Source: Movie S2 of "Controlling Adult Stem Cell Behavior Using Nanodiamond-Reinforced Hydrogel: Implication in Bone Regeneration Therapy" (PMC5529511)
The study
The authors mix nanodiamonds, which can carry the drug dexamethasone, into a gelatin-based hydrogel meant as a scaffold for human adipose stem cells. Before building the scaffold they test the nanodiamonds for toxicity, on cultured cells and on living zebrafish embryos.

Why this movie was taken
It is one of four movies (S1 to S4) of the heartbeat of zebrafish embryos in the different groups after 48 hours of treatment. Treatment began 24 h after fertilization, in embryo buffer. The groups described are untreated, nanodiamonds at 25 µg/mL, nanodiamonds at 100 µg/mL, and camptothecin at 100 nM (positive control). The text does not say which group this movie shows; from its place in the order it may be 25 µg/mL, but this is unsure. It is a single brightfield view with no fluorescent marker; genotype is not given. No clock or scale bar is visible, and frame interval and scale are not stated. Many frames are repeats (1166 frames).

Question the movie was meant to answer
What do the heartbeat and appearance of an embryo look like after 48 hours in its treatment group?

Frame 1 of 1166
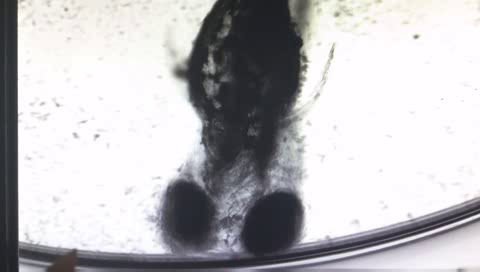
This is a zebrafish about three days after fertilization, lying with its long axis across the view and its snout close to the curved well edge. It has two heavily pigmented eyes, a paler head between them, and a trunk that widens over the yolk. Contrast comes from absorption and scattering: melanin makes the eyes opaque, while yolk and body pigment probably darken the trunk. A thin, curved pectoral fin extends from one flank. From the other rises a faint, out-of-focus shadow, probably its partner, beside a small dark projection of uncertain nature. Limb outgrowth has therefore progressed.

At this age the heart normally has an atrium and a ventricle, lying ventrally between the head and yolk. Pacemaker cells at the venous inflow start each beat; excitation spreads through coupled cardiomyocytes, and calcium entry drives atrial and then ventricular contraction, typically two to three times a second. Such small larvae get most of their oxygen by diffusion, so a weak heart need not kill them quickly, making heartbeat a useful toxicity readout alongside body form.

The experiment asks whether 48 hours of treatment disturbs either. Here the eyes are paired and well formed and the visible body is intact, without obvious gross swelling, though the tail is out of view. The heart cannot be resolved within the dark tissue behind the eyes, and one frame cannot show beating. Specks in the surrounding medium could be particle aggregates or debris, so they do not identify the group.

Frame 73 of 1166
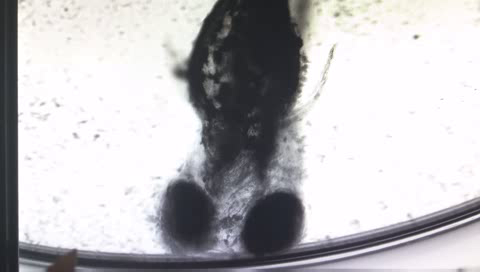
The larva stays at rest: its eyes, trunk and raised pectoral fin keep their positions, with no tail-driven lurch or fin stroke. Axial and fin muscles are therefore not visibly contracting. That fits ordinary quiescence, since larvae of this age typically move in short bouts separated by pauses. Anaesthesia or a treatment effect could look the same, so stillness alone says nothing about toxicity.

The heart probably keeps beating through this pause, because its pacemaker cells fire without input from the motor nerves. The dark tissue where the head joins the trunk, just where the heart should lie, brightens and darkens about once every 8.4 frames of the file, while the eyes, yolk region and well wall show no such rhythm. The change is well under one percent of full brightness, too faint to show chamber walls or to tell filling from emptying, and with only about three views per beat a faster rhythm could appear slowed. The visible body outline remains intact, with no new swelling or tissue breakdown.

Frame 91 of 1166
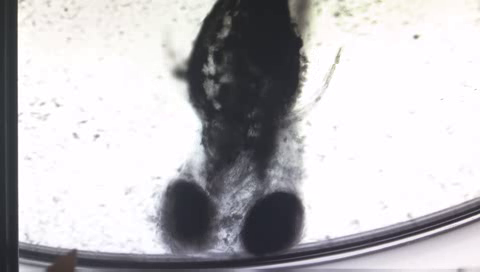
The larva beats its pectoral fins while its trunk and head stay in place. As the previously raised fin sweeps down and disappears beside the body, its partner opens from the opposite flank as a broad, blurred flap. The pair then reverses, and by the current frame the first fin is raised again almost where it began. This looks like left-right alternation, probably driven by opposing abductor and adductor muscles under motor neurons near the hindbrain-spinal cord border. At least one cycle is visible; other larvae beat their fins at about 30 Hz (PMC4097112), so the blurred views may hide further strokes.

In other zebrafish larvae, alternating fin beats fold water along the body, which probably aids oxygen uptake through the skin, and fins can beat this way without the body axis (PMC4097112). Here the larva gains no visible ground, so either that or an abortive swim is possible.

Fin nerve and muscle therefore work, making deep anaesthesia or paralysis unlikely. The small dark projection stays put while the real fin opens beside it, so it is separate from the fin. The fin strokes last too briefly for the faint heart rhythm to be timed.

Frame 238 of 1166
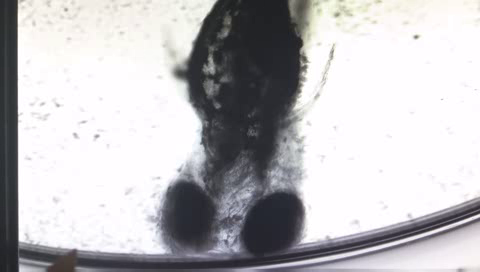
The larva goes quiet again after its brief fin cycle, but its eyes and heart keep working. The visible pectoral fin settles slightly closer to the body early in the interval, then holds that half-raised posture, so the last part of the stroke was probably still finishing at the previous note. Its motor neurons have probably stopped their rhythmic firing, leaving the fin where muscle tone and the elasticity of its thin skeleton and skin balance. The partner stays as a faint blurred blade beside the small projection, and the trunk keeps its place, so the fin beats did not lead into a swim.

Partway through the rest, around frames 165 to 173, both eyes turn abruptly in the same direction by a degree or two while trunk and fins stay still. This is probably a small saccade, with hindbrain circuits driving the eye muscles of both sides together; spontaneous saccades with the two eyes yoked in direction are known in somewhat older larvae (PMC5050213).

The tissue where head meets trunk also keeps a faint regular rhythm, one cycle in about 8.5 frames, clearer now over this longer rest. It is probably the heartbeat, although the atrium and ventricle cannot be told apart.

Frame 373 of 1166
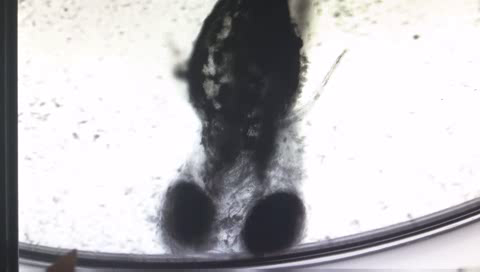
The larva holds its half-raised pectoral fin still for most of this interval, then swings it away from the flank just before the current frame. The base stays anchored while the blade, previously bowed toward the body, straightens and its tip moves outward. The trunk, eyes and surrounding particles keep their positions, so neither body movement nor a water current explains it. The likeliest cause is a fresh burst from fin motor neurons shortening the abductor muscle, with the flexible blade unbending as it is pulled outward. Relaxing adductor tone could contribute.

The onset after a long, steady hold supports the earlier reading of intermittent motor drive and shows that the rest was not a loss of function. The opposite fin has not opened, so this may be the first stroke of another alternating bout or only a posture adjustment. The heart probably beats on steadily through the hold: the junction of head and trunk keeps the same faint rhythm, about 8.5 frames per cycle, although no chamber outline can be made out through the dark tissue.

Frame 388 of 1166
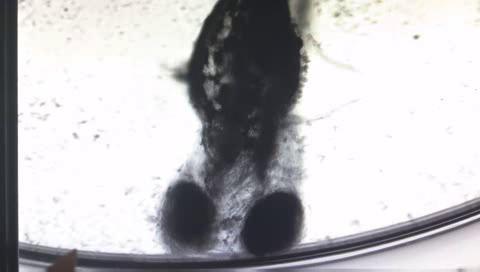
The larva launches a second bout of pectoral fin beating, so the outward swing in the last note was the start of rhythmic strokes and not a posture adjustment. The raised fin folds toward the flank as its partner opens on the other side as a broad, translucent flap. The pair then reverses, reverses again, and ends with the first fin spread wide, both thin margins showing as its blade turns. At least two left-right cycles are visible, and the sparse distinct frames probably miss strokes, since larval fins usually beat at about 30 Hz (PMC4097112).

Repeated alternation strengthens the case for a central rhythm generator that probably drives the two fins' abductors in antiphase through crossed inhibition. The blade has only a flexible internal skeleton at this age, so it twists and bends with the stroke.

The trunk holds its place, favouring water stirring over propulsion, but nearby particles do not drift, so no flow is demonstrated. The bout is too short to time the heart.

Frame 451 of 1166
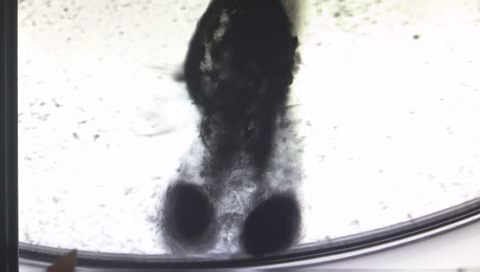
The larva ends its second fin bout, rests, then starts a third bout that moves the trunk for the first time. The spread fin folds away as its partner opens once more, then both settle half-raised; the partner rests as a faint blade-like shadow beside the small projection. After this short rest, the partner bows outward while the first fin folds, and at the current frame the first has left view and the partner is open on its flank.

The body has also rolled slightly: pale gaps between pigment patches narrow, the head tissue presents a different pattern, and the trunk shifts toward the open fin. Surrounding particles stay put and in focus, so the animal moved, not the dish. The fin opens before the trunk rolls, so the stroke's reaction force could have tipped the body, but axial muscle may equally have contracted on one side; with the tail out of view, these cannot be separated.

The rest is too short, and the roll too disturbing, for the faint heart rhythm to be timed.

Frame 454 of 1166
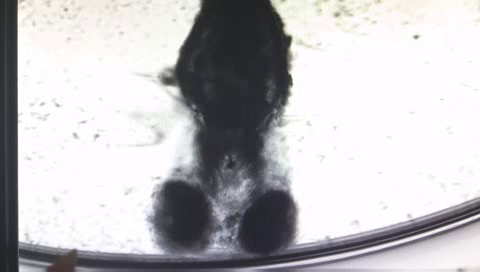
The larva continues to roll about its long axis and shifts bodily toward the side of the open fin. The roll brings its midline closer to facing the viewer: matching pale structures now flank the narrow junction of head and trunk, the eyes look more equal, and the long pale gap in the trunk pigment is largely lost. Much of this change happens within one distinct frame, and the medium's particles stay put.

Such speed means active muscle, not drift. Head and trunk move together with little visible bend, so fin thrust or a twist driven by the hidden tail could both be responsible. The tail is the likelier driver, since larvae raised without pectoral fins hold roll and yaw as steadily as normal ones while swimming (PMC4097112), suggesting that the fins exert little turning force. In other larvae, the vestibular system drives righting through spinal motor neurons; this could be that response, but dorsal and ventral cannot be told apart here.

The small flank projection travels with the body, so it is attached tissue or something stuck to the skin. Rotation swamps the faint cardiac rhythm.

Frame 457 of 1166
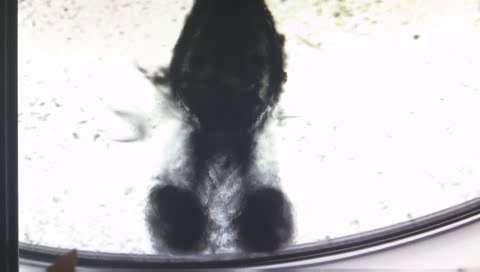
The larva is still turning. In one further abrupt step its eyes come level and look nearly matched, a dark midline spot behind them drops out of view, and the pale head tissue shows a more even, converging pattern. Head and trunk shift together toward the open fin, while the particles in the medium stay put. A small turn of the head accompanies the roll, and some pitch may contribute.

The open fin has also moved: its blurred margin lies farther from the flank and curves into a hook, by more than the body's shift explains. In other larvae the blade bends backward like this during abduction, probably passively (PMC4097112), so fin abductors are probably still active, with body motion adding to the load on the blade. Fin thrust could contribute to the turn, but the hidden tail could equally drive it.

The more symmetrical pose is compatible with righting without proving it. The movement still masks the heart's faint rhythm.

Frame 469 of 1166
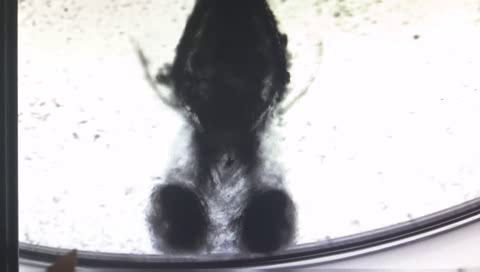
The larva ends its stroke and brings both pectoral fins to rest half-raised, one on each flank. The fin that was thrown out in a hook folds back within the first distinct step to a thin, backward-slanting margin, while its partner appears opposite, faint at first and then clearer along its length as it settles. Alternating motor drive has probably paused, leaving muscle tone and skin elasticity to set the same posture on both sides, at least briefly. Seeing the pair together supports the idea that the blurred shadow earlier was the partner fin resting half-raised, put out of focus by the tilted body.

The body also recoils slightly: trunk and head shift back away from the formerly open fin, and the dark midline spot behind the eyes returns. The larva then holds almost still, so the turn has ended in a more level pose. Balanced fins may help steady it, though contact with the dish could too. The hold is too short to time the heart's faint rhythm.

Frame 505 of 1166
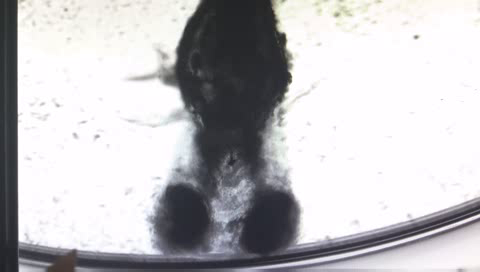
The larva beats its fins again, now with both visible together, giving the clearest evidence yet for left-right alternation. One fin swings wide as its partner folds toward the body; both return to the half-raised posture and hold it briefly, then the partner spreads while the first folds. By the current frame the first is wide again and its partner is returning. Abductors on one side and adductors on the other are therefore probably driven together, as expected from hindbrain-spinal circuits with crossed inhibition. The pause between strokes shows how readily this drive stops and starts.

The head edges back slightly from the earlier turn during the first strokes, and trunk and head then roll a little at the end: a pale gap opens in the trunk pigment and the head pattern changes. The head shifts away from the open fin, whereas the earlier turn went toward it, so simple fin opening cannot set direction. Stroke phase or hidden tail bending may matter. The movement again hides the heart's faint rhythm.

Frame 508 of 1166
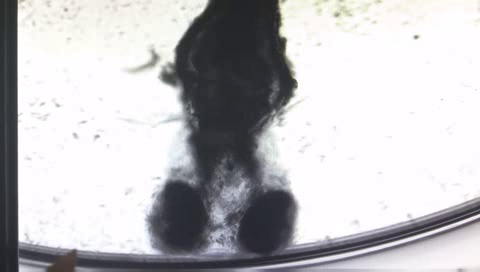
The larva makes one abrupt turn during its fin bout, combining a roll with a slight swing of the long axis. The head moves toward the side of the widely spread fin while the trunk moves the other way. The pale gap in the trunk pigment on the open-fin side is lost and another appears on the opposite flank, so the last roll probably reverses. Particles in the medium stay put.

The spread fin's blurred margin curls into a hook, as in the earlier turn, suggesting a flexible blade bent by water, muscle or both. The opposite fin shows a shorter margin, so it is either folding or foreshortened by the roll. Drag on one open fin could pivot the head toward that side, but the opposed head and trunk shifts would equally fit axial muscle contraction or hidden tail thrust.

Rotation again swamps the heart's faint rhythm.

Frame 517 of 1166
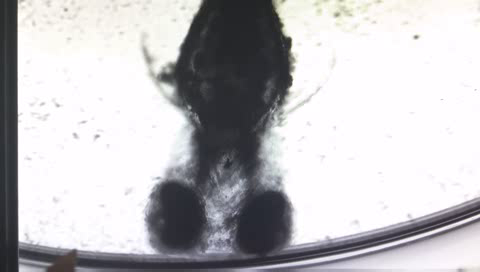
The larva finishes the turn and brings both pectoral fins to a shared half-raised posture. The spread fin stays wide while the head swings a little farther toward it. It then snaps back within one distinct step to a thin, backward-slanting margin, just as its partner lengthens into a broad curve on the other flank. Because the body rolls little during that step, the partner was mostly folded before, not merely foreshortened. Opposite movements fit coordinated switching between abductors and adductors, though elastic recoil could supply part of the return.

The head recoils slightly as the fins change, and the trunk ends more evenly exposed, with pale pigment gaps on both flanks. The head swing slows before the fin closes, so fin folding did not stop it; water drag or hidden axial muscles probably did. The fins hold nearly still afterward, too briefly to tell rest from mid-stroke.

The head tissue changes with this motion, which masks any separate beat of the heart.

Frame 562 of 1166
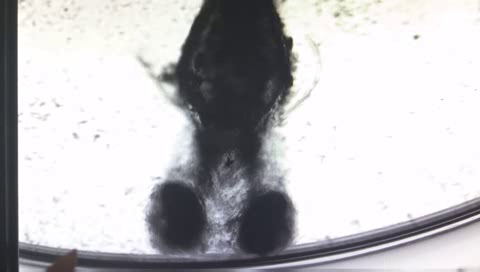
The larva was resting its fins after all, which settles the doubt in my last note: both pectoral fins hold the half-raised posture for most of this interval. Early on, one fin eases slightly toward the body, slowly enough to suggest relaxing muscle and elastic recoil. Just before the current frame, that fin folds further and its margin sharpens, while its partner swings away from the opposite flank.

These paired, opposite shifts after a steady hold look like the onset of another alternating bout, probably driven by abductors on one side and adductors on the other. Both fins leave the same resting posture together, which supports shared central control, although a small posture adjustment remains possible.

The head shifts only minutely at this onset and the trunk keeps its pose, so the movement begins in the fins without a visible turn. The quiet stretch is too short to time the heart's faint rhythm securely.

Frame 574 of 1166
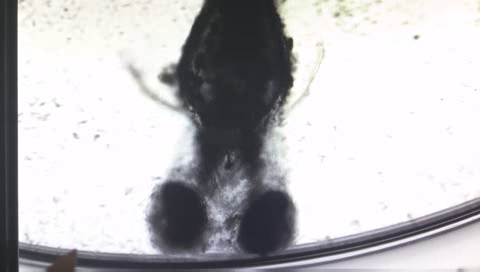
The larva runs at least one full left-right fin cycle, so the opposed shifts in my last note did begin a beating bout and were not a posture adjustment. The folding fin first collapses almost flat against the flank while its partner spreads wide. The pair then reverses, and both swing back to the half-raised posture, where they change little at the end. Abductors and adductors on the two sides are therefore probably switching in opposite phase under the hindbrain-spinal rhythm generator, with elastic recoil perhaps helping the return. This could be a pause or mid-stroke.

The trunk rocks slightly as the first fin opens: the pale pigment gap on that side disappears, then returns when the fins reverse. The eyes and head barely move. This small, reversible roll fits a reaction to the fin stroke, although hidden axial muscle could contribute, and no lasting turn follows. Opposed strokes may largely cancel, favouring water stirring or balance over travel. The bout is too short to time the heart.

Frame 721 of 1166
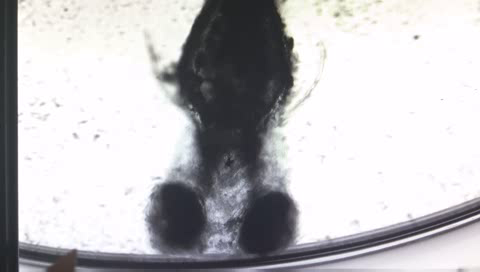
The larva ends this bout and rests, so the half-raised fins in my last note were still finishing a stroke. Early in the interval the more widely held fin folds back until its margin crosses the small flank projection, while its partner opens slightly into a fuller curve. Both fins then hold that posture, with no further stroke seen, although a very brief one could have been missed. The fin motor neurons have probably fallen silent apart from tonic drive, leaving muscle tone and elastic tissue to set the pose. The return of a long rest after repeated beating again supports intermittent drive, not fatigue or failure.

The trunk nearly keeps its position, but the eyes do not stay quite fixed: their outer margins creep slowly outward on both sides, too gradually for a saccade. Slow eye drift could do this, or a slight settling of the head.

Stillness also brings the heart back within reach. The tissue where head meets trunk, now near the midline, brightens and darkens about once every 8.4 frames, essentially the rhythm of the first rests, while the eyes, yolk region and well wall do not. The heart has therefore probably kept its pace through the fin bouts and rolls, though no chamber can be outlined.

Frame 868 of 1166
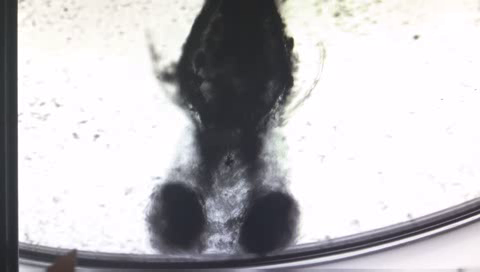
The larva stays at rest, with both pectoral fins half-raised and no visible stroke, roll or head swing. This quiet spell now lasts about as long as the long rest between the first two fin bouts, so it still fits intermittent motor drive and gives no sign of failing function. A very brief stroke could fall between the views, but the fin margins, pigment gaps and midline spot all keep their places.

The eyes are less quiet. Around frame 845 both turn abruptly in the same direction, one by more than a degree and the other less, while trunk, head and fins stay fixed, then begin easing back. A jump followed by slow return resembles the spontaneous saccades and drifts of somewhat older larvae, in which the two eyes also move unequally (PMC5050213). Brainstem eye-movement circuits and eye muscles are therefore probably working even while the fins rest.

The body holds its roll angle. Tonic muscle activity, buoyancy or support from the dish could each explain that; the snout lies close to the curved edge, probably the well wall. The faint rhythm at the head-trunk junction continues at about 8.5 frames per cycle, so the heart is probably still beating.

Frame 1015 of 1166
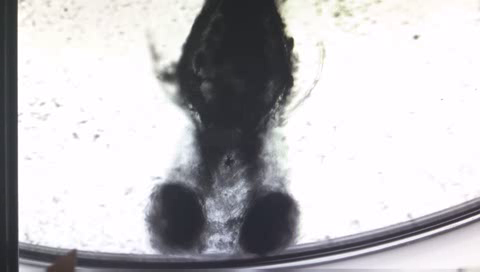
The larva remains at rest: its fins, trunk and head hold their pose, while its eyes only ease slowly back after their last jump, by less than a degree. This pause is now clearly the longest in the movie, outlasting the one between the first two fin bouts. Bout timing is irregular in healthy larvae too, so one long rest shows neither fatigue nor toxicity. A complete fin cycle could fit between these views, but both fins would have had to return to the same half-raised pose each time.

The dark midline spot behind the eyes has short, radiating arms, so it is probably a melanophore, a branched pigment cell in the skin. Its arms keep their shape, giving no sign of pigment gathering or spreading. Such cells are common on top of the head at this age; if this is one of them, the view is dorsal and the ventral heart lies beneath the head and trunk tissue. That fits where the faint heart rhythm is found: just tailward of the spot, near the midline, still one cycle in about 8.5 frames. Before the roll it lay toward one side of the junction, as expected of a deep organ seen obliquely.

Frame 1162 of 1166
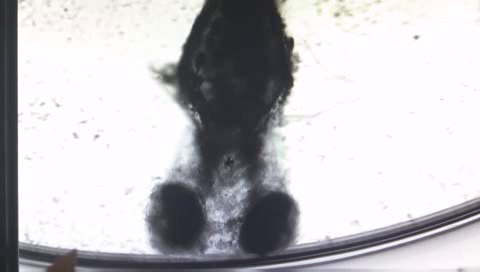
The larva breaks its longest rest with another bout of opposed fin beats. Both pectoral fins hold the half-raised posture until about frame 1146. Then one swings out while the other folds against the body; the pair reverses, reverses again with the first fin opening as a broad flap, and by the current frame the second is spread wide once more, both thin margins of its blade stretching out from the flank. At least two left-right alternations have therefore occurred, so hindbrain-spinal circuits are probably again driving the abductors on one side and the adductors on the other. The long pause was not loss of fin function.

The folded fin overlaps the small flank projection, giving it a ragged tip, but the projection's base keeps its place, supporting the view that it is separate from the fin. The eyes, melanophore-like spot and trunk barely shift, so the strokes have produced no clear turn.

The larva remains motor-competent and outwardly intact where visible. Up to the bout, the faint rhythm at the head-trunk junction still ran at about 8.6 frames per cycle, so the heart probably beat at a steady rate, although its force cannot be judged and cardiac safety or toxicity is not established.

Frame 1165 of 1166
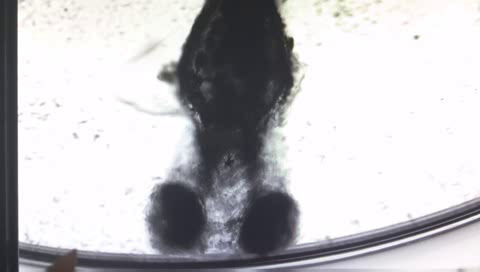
The larva reverses its fin stroke yet again, continuing the alternating bout. The wide-open fin closes within one distinct step and then shows only as a thin margin close to the flank. Its partner appears opposite, faint at first and then spread, both edges of its blade visible. Hindbrain-spinal circuits have probably swapped abductor and adductor drive between the two sides once more, so the restart after the long rest is sustained, not a single twitch.

The small flank projection loses its ragged tip as the fin beside it opens, which fits the folded blade having overlapped it. Eyes and melanophore-like spot hold their places, with at most a slight trunk roll, consistent with opposed strokes largely cancelling.

The movie thus ends with working fin nerve and muscle. The heart is known only from its faint rhythm during rests, and the treatment group remains unknown.

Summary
This larva, about three days old, alternates rests with short bouts of left-right pectoral fin beating, while a faint rhythm where head meets trunk is probably its heartbeat. The intermittent fin pattern probably reflects a hindbrain-spinal rhythm generator driving abductors on one side and adductors on the other. No time scale is given, so times are frame numbers.

After an initial rest, the fins beat from about 73 to 91, rest, and beat again from about 371 to 400. A third bout begins near 441; an abrupt roll at 445 to 457 leaves the eyes more level, and alternating strokes with brief pauses follow until a second roll and head swing at 508 to 517. Another bout runs from about 561 to 577. The longest rest lasts until about 1146, when alternating strokes resume and continue to the end. During two rests, near 165 to 173 and at 845, both eyes jump together by a degree or two, probably small saccades.

The larva never swims away. Fin beating may stir water along the skin, which takes up most of the oxygen at this age, but no flow was seen.

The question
The movie answers the question in part. No chamber can be outlined, but in every long rest (91 to 371, 577 to 1146) the tissue at the head-trunk junction brightens and darkens about once every 8.4 to 8.6 frames, while eyes, yolk region and well wall do not. In the study's first and fourth movies the same kind of rhythm lies where the heart is expected, which supports reading it as the heartbeat. The heart is thus probably beating at a steady rate. The change is faint and there are only about three views per beat, so a faster rhythm could appear slowed; beats per minute, chamber order and force cannot be given.

Appearance is clearer. Frames 1, 574 and 1165 show paired, pigmented eyes and an intact head and front trunk without obvious gross swelling; the later two also show both fins. The tail is out of view, and pericardial swelling could be hidden. Fin and eye movements show working nerve and muscle. The medium holds sparse specks, against clear medium in the first movie and dense clumps in the third, which fits a low particle dose but does not prove it. With the group unconfirmed, none of this establishes safety or toxicity.

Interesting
1. The fins beat in bouts with little travel (388, 505, 574, 1165). Alternation is well supported; a respiratory role here is a guess. In other larvae, fin-only bouts are uncommon under normal conditions and fin bouts increase in low oxygen (PMC4097112), so crowding, poor oxygen supply or treatment could each raise them. Measuring oxygen, adding tracer beads and comparing groups with timed, high-speed video would test this; such fins beat at about 30 Hz, too fast for these views.

2. Abrupt rolls accompany some strokes (445 to 457, 505 to 517) but hardly any occurs with others (574, 1165). The first may be vestibular righting. Larvae without pectoral fins keep normal roll and yaw stability (PMC4097112), so the hidden tail is the likelier driver. Confidence is low. Whole-body side-view video after controlled tilts, with fins or tail restrained in turn, would separate the drivers.

3. The trunk is very opaque, one flank is rough-edged, and a small projection on the other moves with the body. Melanin and yolk could explain the opacity; skin outgrowth, adhering debris or particle aggregates could explain the rest. In the third movie dark clumps lie against the body, making adhering material plausible, but I cannot choose. Rinsing, pigment-blocked larvae, histology and Raman imaging for diamond would distinguish them, and pigment-blocked larvae viewed ventrally would also expose the heart for a proper rate.

